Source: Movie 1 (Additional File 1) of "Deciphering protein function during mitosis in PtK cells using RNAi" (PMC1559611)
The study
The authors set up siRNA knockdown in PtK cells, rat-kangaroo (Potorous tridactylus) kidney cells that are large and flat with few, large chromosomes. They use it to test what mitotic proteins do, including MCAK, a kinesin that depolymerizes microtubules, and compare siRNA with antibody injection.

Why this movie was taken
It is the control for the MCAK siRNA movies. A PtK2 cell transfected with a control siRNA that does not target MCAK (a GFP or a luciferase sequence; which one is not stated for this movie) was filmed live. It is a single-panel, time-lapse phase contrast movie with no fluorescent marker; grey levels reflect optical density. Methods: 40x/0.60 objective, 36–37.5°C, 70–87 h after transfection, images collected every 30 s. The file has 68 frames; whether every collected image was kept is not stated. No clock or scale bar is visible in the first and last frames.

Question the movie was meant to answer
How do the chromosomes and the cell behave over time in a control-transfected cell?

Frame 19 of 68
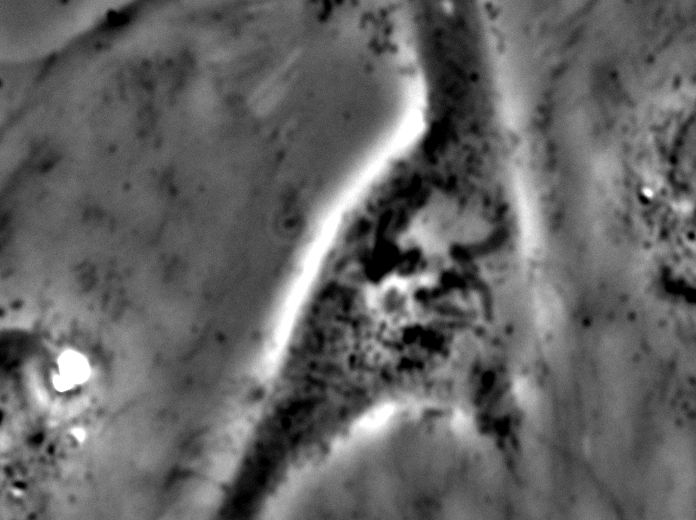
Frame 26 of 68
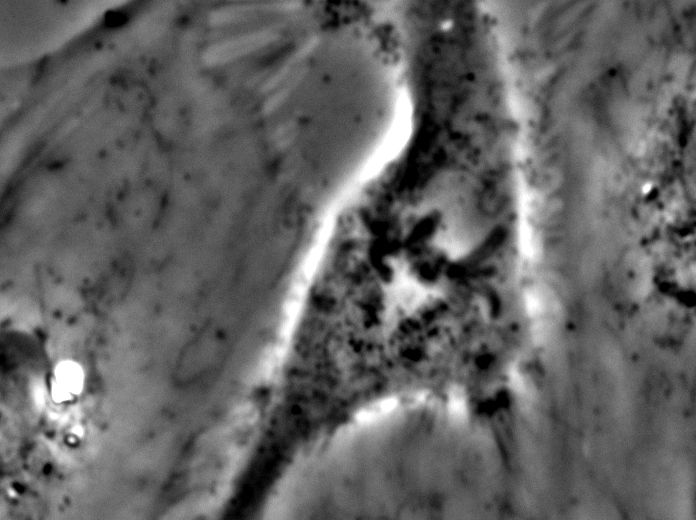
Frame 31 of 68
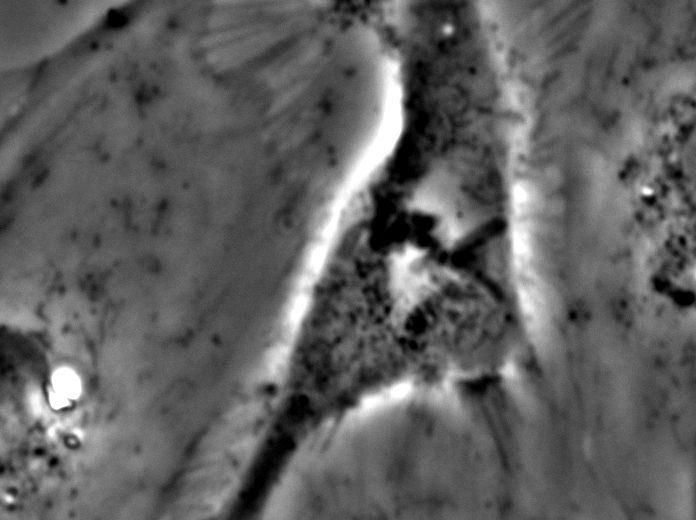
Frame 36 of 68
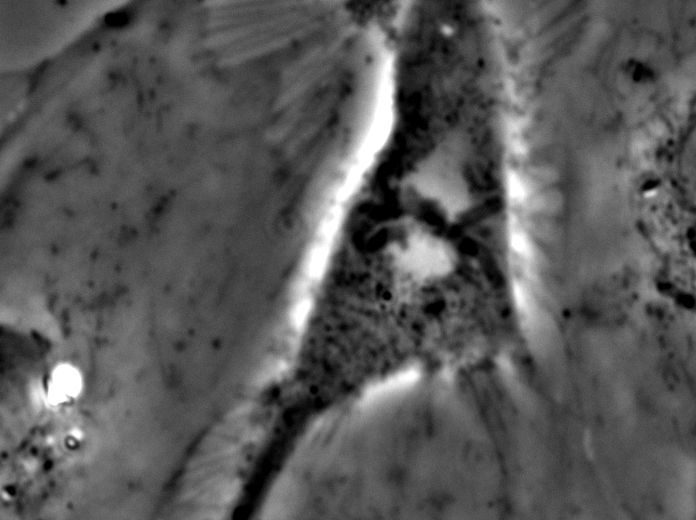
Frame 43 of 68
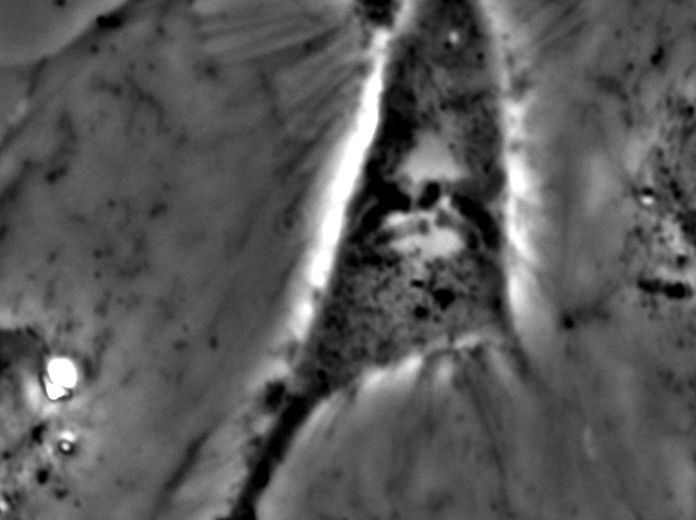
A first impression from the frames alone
The spindle travels into the cell's narrow neck and turns, instead of staying in the roomier broad end. Seen: both organelle-poor half-spindles and the plate shift together toward the narrow end while their spacing changes little, and the initially oblique axis turns toward the cell's long axis. Over the same period the broad margin retracts and the neck's kinked side straightens and widens. Known: cortical dynein pulling on asters, guided by cell shape or retraction fibres, can move and orient spindles. Inference: the cell's geometric centre may itself move as the broad end retracts, so the spindle could be following a moving centre, being pulled toward the neck, or being pushed by the retracting end. The background explains none of this, and the displacement carries through into the placement of the division.

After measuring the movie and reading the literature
Spindle shifts along with most of its cytoplasm
In the one control kidney cell filmed, the spindle shifts about half its own length and turns roughly 25-30 degrees to line up with the cell before dividing, but most of the surrounding cell contents shift the same way as the cell changes shape, so only a small part of the movement could be the spindle's own.

First what could not be tested. The cell leaves the field at the top and lower left, so spindle position relative to the whole cell, the decisive test, cannot be measured. Phase contrast cannot show forces, dynein or astral microtubules. One test went against an easy reading: the distance from spindle to trailing margin is not reliably constant.

What is seen, in one cell: between frames 26 and 47 the spindle midpoint shifts 69 pixels toward the neck, and over frames 20-47 its axis turns roughly 25-30 degrees to the cell's long axis. Patches in neighbouring cells move by -1 to +3 pixels per seven frames, so this is not stage drift. It begins near frame 26, later than first listed.

The cytoplasm shares most of the shift. Checked patches sum to 62 pixels ahead of the spindle, 53 just behind, 43 farther behind and 24 in the neck. Many patches fail the check, so these are approximate. The neck widens from 73 to 131 pixels, but the spindle still ends in a narrower part than it left. The margin retracts unevenly, 28 to 45 pixels on the left and about 70 or more on the right.

I therefore favour shape change as the main determinant: contents are redistributed from a retracting broad end, and the spindle is carried with them or recentres on the new outline. That is inference. Against it, the spindle outpaces the nearby cytoplasm by 7 to 26 pixels, the lower-zone gap to the margin grows from 116 to about 137 pixels, and an earlier retraction of about 30 pixels did not move the lower bright zone. An active pull contributing the remainder, or a spindle that drags cytoplasm, is not excluded.

The shift toward the neck repeats in none of three other movies. In the IgG control the plate moves about 45 pixels away from its neck; movies 2 and 4 could not be tracked reliably.

The source passages, Figures 2, 3 and 5 and the movie captions say nothing of spindle position. The nearest opened work shows that prometaphase shape and edge retraction predict spindle orientation, and that spindles in flat cells can travel far by an LGN- and microtubule-dependent route unaffected by myosin inhibition. What is left is a single-cell description of spindle and cytoplasm shifting together: real, modest, and of a known kind.

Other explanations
1. Active recentring on a moving cell centre (astral microtubules). For: in-field centroid moves the same way (256 to 199 px), spindle outpaces cytoplasm. Against: full cell not in the field, not testable. About 35%; it overlaps the best explanation.
2. Dynein/LGN pull specifically toward the neck (first reader's lead). For: spindle gains 7-26 px on the cytoplasm, lower-zone gap grows; strong spindle travel in flat cells is known (PMC7521479). Against: most of the shift is shared by cytoplasm; in 1 of 1 testable other movies (movie 3) the spindle moves away from the neck. Also an active spindle could drag cytoplasm, so co-motion does not rule it out. About 25%.
3. Push by the retracting edge. For: retraction accompanies the shift. Against: gap not constant, no resolvable lead or lag, early retraction moved nothing. About 10%, overlaps carrying.
4. Stage drift: excluded by neighbours.
5. Undirected wandering of a flat cell's spindle: not excluded with one cell, about 10%.

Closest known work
Nearest opened: PMC12193269 (passages): uneven edge retraction during prometaphase sets a long axis that predicts spindle orientation in HeLa and 3T3. Same: axis lines up with a shape that changes in prometaphase. Differs: orientation, not translation or cytoplasm movement, in the passages read.
- PMC4910015 (opened, passages): HeLa spindle axis correlates with and turns toward retracting edges via caveolin-1/LGN/NuMA. Differs: here the translation is away from the retracting margin; no molecular data.
- PMC7521479 (opened, passages): monopolar spindles in flat Rap1* HeLa cells travel over 10 um, LGN- and microtubule-dependent, unaffected by myosin inhibition; bipolar spindles align to the long axis. This counts against a contractility-only view. Differs: engineered monopolar cells.
- PMC6597755 (opened, passages): spindle off-centring and recentring in HeLa after actin disassembly. Differs: drug-induced.
- PMC7614879 (opened, passages): Ras, contractility and retraction fibres alter cumulative spindle movement.
- PMC7759381 (not opened, abstract): asters and organelles co-move in frog egg extract.
Left as new: only the description, in one PtK2 cell, of cytoplasm and bipolar spindle shifting together.

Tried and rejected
My first version claimed a constant 151 +/- 5 px gap; rejected, because it depends on the columns used and the lower-zone gap in a check grows. Region phase correlation for drift was unreliable. Long single-patch organelle tracks had minima of 0.3-0.45 and were replaced by checked windows. Several mark tracks jumped and are not used; movie 3's left debris mark jumped too (+36 px, error 7). Movie 2 and 4 tracks failed the check. Full-cell centroid impossible (cell leaves the field), so the first reader's refuting test is unfinished. Daughter sizes and furrow placement not measured for the same reason. Lead/lag not resolvable.

